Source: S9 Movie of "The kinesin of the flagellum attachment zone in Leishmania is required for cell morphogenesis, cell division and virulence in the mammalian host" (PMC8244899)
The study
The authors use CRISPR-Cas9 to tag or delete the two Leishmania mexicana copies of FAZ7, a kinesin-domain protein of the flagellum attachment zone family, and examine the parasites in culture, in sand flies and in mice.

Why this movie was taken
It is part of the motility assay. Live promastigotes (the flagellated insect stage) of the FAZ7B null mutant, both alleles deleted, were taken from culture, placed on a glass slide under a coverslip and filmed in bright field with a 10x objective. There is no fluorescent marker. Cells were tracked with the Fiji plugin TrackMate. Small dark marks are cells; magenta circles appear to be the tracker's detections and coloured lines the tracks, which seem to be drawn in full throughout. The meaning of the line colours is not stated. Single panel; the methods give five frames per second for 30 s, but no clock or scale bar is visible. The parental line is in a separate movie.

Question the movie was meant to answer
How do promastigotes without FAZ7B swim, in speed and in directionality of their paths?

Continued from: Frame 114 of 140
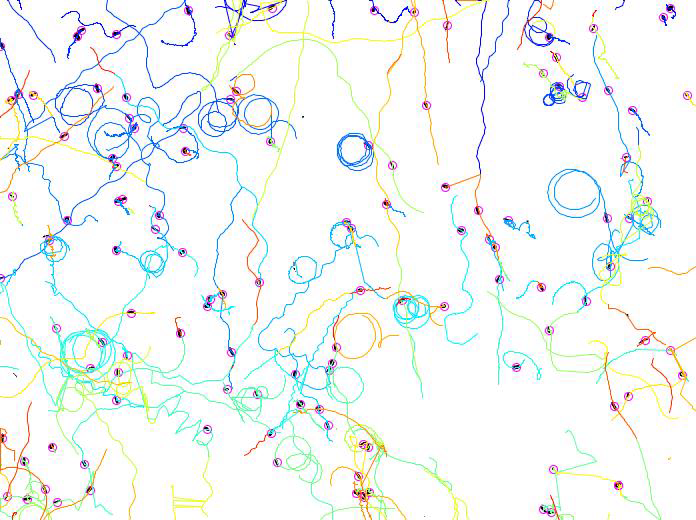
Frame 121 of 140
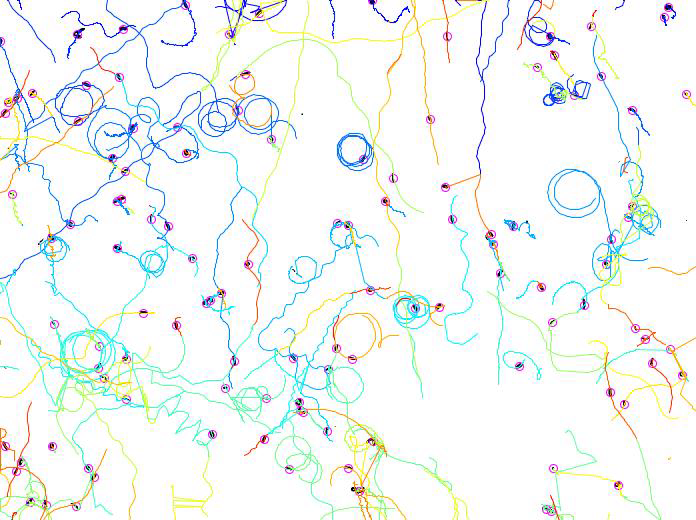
The null cell that abandoned circling keeps running nearly straight, so it has held its new steering for at least two intervals. It reaches the edge of the right-hand tangle after travelling about as far as the smaller-ring cell, which covers about a fifth of a lap in the commoner sense. Thrust therefore survives the switch, as expected if its beat became more symmetric or it left the glass.

Encounters are again mostly crossings. On the big crowded ring, the circler that had overlapped a nearly stationary cell now emerges beyond it, settling that open case. Below mid-field, the recent circler and an oncoming swimmer brush past each other; the circler still completes about a seventh of a lap in the less common sense, so close passage does not reset its turning bias. To the right of mid-field, a brisk swimmer runs up to a nearly stationary pair, outcome unknown. The zigzag swimmer rounds another turn, this time in an open curve without stopping, covering under half the smaller-ring cell's path.

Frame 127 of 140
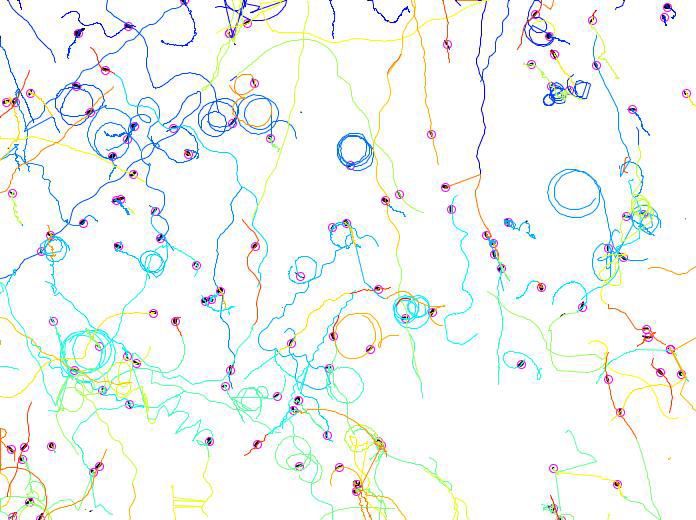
The null cells hold their steering through close encounters, so brief contact still looks too weak to reset a beat bias. The recent circler below mid-field covers about a seventh of a lap in the less common sense while the swimmer it brushed past carries on the other way along the far side of the same ring. The smaller-ring cell advances about a sixth of a lap and a circler on the big crowded ring about a fifth, both in the commoner sense. Beside the big ring, what looked like one cell separates into two, again probably a crossing.

The former large-ring circler enters the right-hand tangle close to another cell, and I cannot tell which is which afterwards, so its later steering is uncertain. The zigzag swimmer keeps modest headway, about half the smaller-ring cell's path.

The small-ring cell near mid-field is detected again, lost and refound as it creeps round. Its flagellum probably still drives it weakly while focus or orientation changes.

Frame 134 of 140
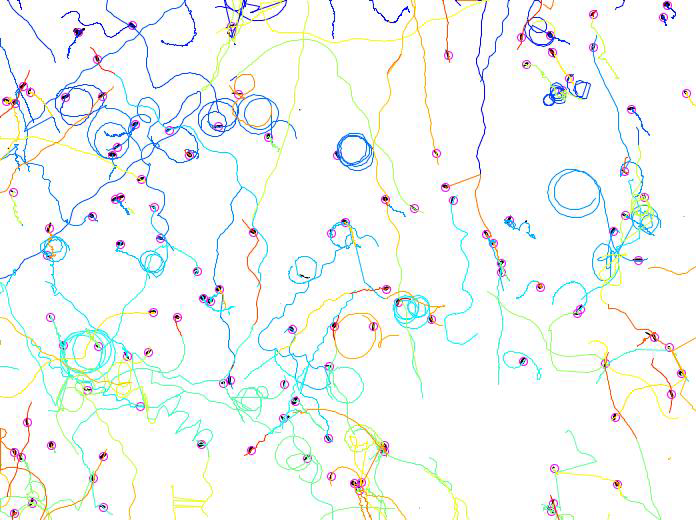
The null cells' steering remains stable where they can still be followed, even while other cells make little headway. Over these 1.4 s the smaller-ring cell covers about a sixth of a lap and a circler on the big crowded ring about a fifth, both in the commoner sense. The circler below mid-field covers nearly a fifth the opposite way, so its new bias has lasted since about frame 86, probably through a sustained beat asymmetry or closeness to the glass.

Thrust differs more between cells: the zigzag swimmer advances about half the smaller-ring cell's path, and the small-ring cell near mid-field creeps on despite losing its detection again.

In the right-hand tangle, the two cells I could not tell apart head separate ways, which fits a passing contact but leaves the former circler's steering unresolved. Beside the big ring, the pair that split at frame 127 moves farther apart, again favouring crossing over adhesion. None of this yet attributes the mix to FAZ7B loss.

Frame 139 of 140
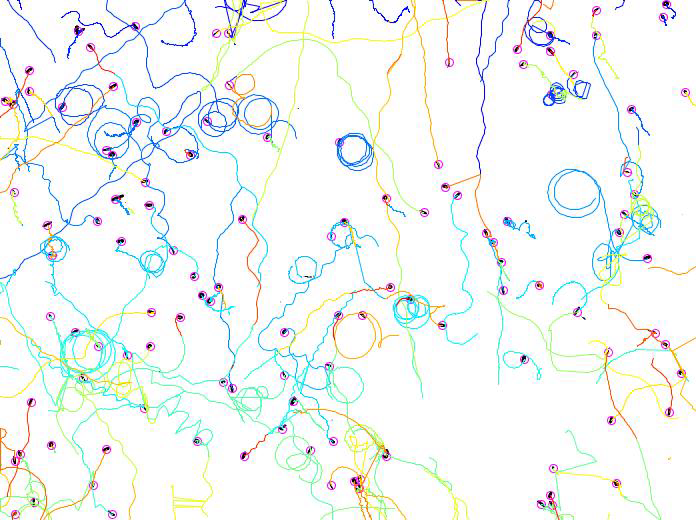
The null cells end the recording as mixed as they began: thrust is widespread, but steering decides how much ground each gains. Over this last second the smaller-ring cell covers about a ninth of a lap and a circler on the big crowded ring about an eighth, both in the commoner sense, while the recent circler below mid-field covers about an eighth the opposite way. The swimmer it brushed past near frame 119, having followed the other side of the same ring, now approaches it again from ahead; they have not yet met. The zigzag swimmer advances less than half of the smaller-ring cell's path as it loops back.

To the right of mid-field, a swimmer leaves a nearly stationary cell and moves briskly on, and a touching pair near the lower right parts, again fitting passing contacts. The trio left of centre still barely shifts.

*FAZ7B* is therefore not essential for flagellar propulsion or sustained turning. Parental cells in their separate movie also circle, but moving ones swim about 1.7 times as fast and somewhat straighter, so losing FAZ7B probably weakens propulsion and directionality. How, perhaps by disturbing the way the flagellum is anchored, is not shown here.

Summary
*Leishmania* promastigotes swim with a single anterior flagellum. From other work, symmetric tip-to-base waves pull the cell forward and asymmetric base-to-tip beats reorient it (PMC7595685), and wild-type promastigotes already tend to swim in curved paths (PMC5308837). Flagella are unresolved here, so beating is inferred from paths. Times assume five frames per second.

Throughout (0 to 27.6 s), FAZ7B-null cells wound forward, circled, zigzagged or barely moved, side by side. Neighbours swam in opposite directions, ruling out drift as the main cause. Two isolated circlers kept their turning sense, one of them to the end. The other completed about two laps on a circle that widened by about a third at nearly constant speed, left it near 21 s and ran nearly straight until about 24 s, when its identity became uncertain. Another cell nearly stopped, hooked round and settled into circling near 17 s, in the less common sense, and continued to the end. The zigzag swimmer swept from side to side with a period of about 8 s, and its near-stops fell at the turns. Most close encounters ended in separation, suggesting crossing rather than adhesion.

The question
Null promastigotes still swim: winding cells, brisk straighter swimmers and sustained circlers show propulsion across frames 1–139. Directionality is heterogeneous. Some cells gain ground, circlers return near their start (frames 1–107), and zigzag or nearly stationary cells gain little. Circlers often match winding swimmers in path length, so curvature limits their net progress.

Measured the same way in the parental movie, cells are faster. Among 5 s stretches of moving cells, median path speed is about 8.7 px/s in the null and 14.6 px/s in the parental line, a fall of about 40%. Net displacement over path length has a median of 0.92 against 0.96, and 56% against 68% of stretches exceed 0.9. Slow stretches (below 3 px/s) make up 45% against 33%. Loss of FAZ7B therefore goes with clearly slower and modestly less directional swimming, but not with a new type of path, because parental cells circle too. This compares one field of each line, assumes equal magnification and frame interval, and treats repeated stretches of one cell as separate. Abrupt straight links and lost detections (frames 16, 40, 47, 114–127) can distort the published tracks; the speeds here come from following the detections afresh.

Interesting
First, curvature changes with little lasting change in speed. The large-ring cell's turning fell from about 40 to 27 degrees per second before it straightened (frames 1–107), at 13 to 14 px/s. This could mean a slowly relaxing bend in beat or body, or departure from the glass. A model promastigote showed no stable swimming along a wall (PMC6333917), which makes simple capture by the glass less likely. I am fairly sure of the change, unsure of the cause. High-speed, high-magnification imaging with depth tracking, in null, parental and add-back cells, would separate these.

Second, handedness differs between cells. Of the tracks that turned steadily through at least half a lap, 11 went clockwise as viewed and 5 the other way, and the parental movie gave 8 and 4. These splits are within chance, include repeat tracks of one cell, and three-dimensional tracking of wild-type cells found no overall chirality (PMC8238501). Small individual asymmetries explain this best; opposite glass faces could contribute. Focusing on each face separately would test that.

Third, the zigzag swimmer may be following a helix seen from the side. Its cycle is close to a circler's lap time, its near-stops coincide with most of its turns, and the cell looks darkest at most of them, as if pointing along the line of sight. Repeated stops to reorient remain possible. It is one cell; depth-resolved tracking would decide, and counting such cells in both lines would test any link to FAZ7B.

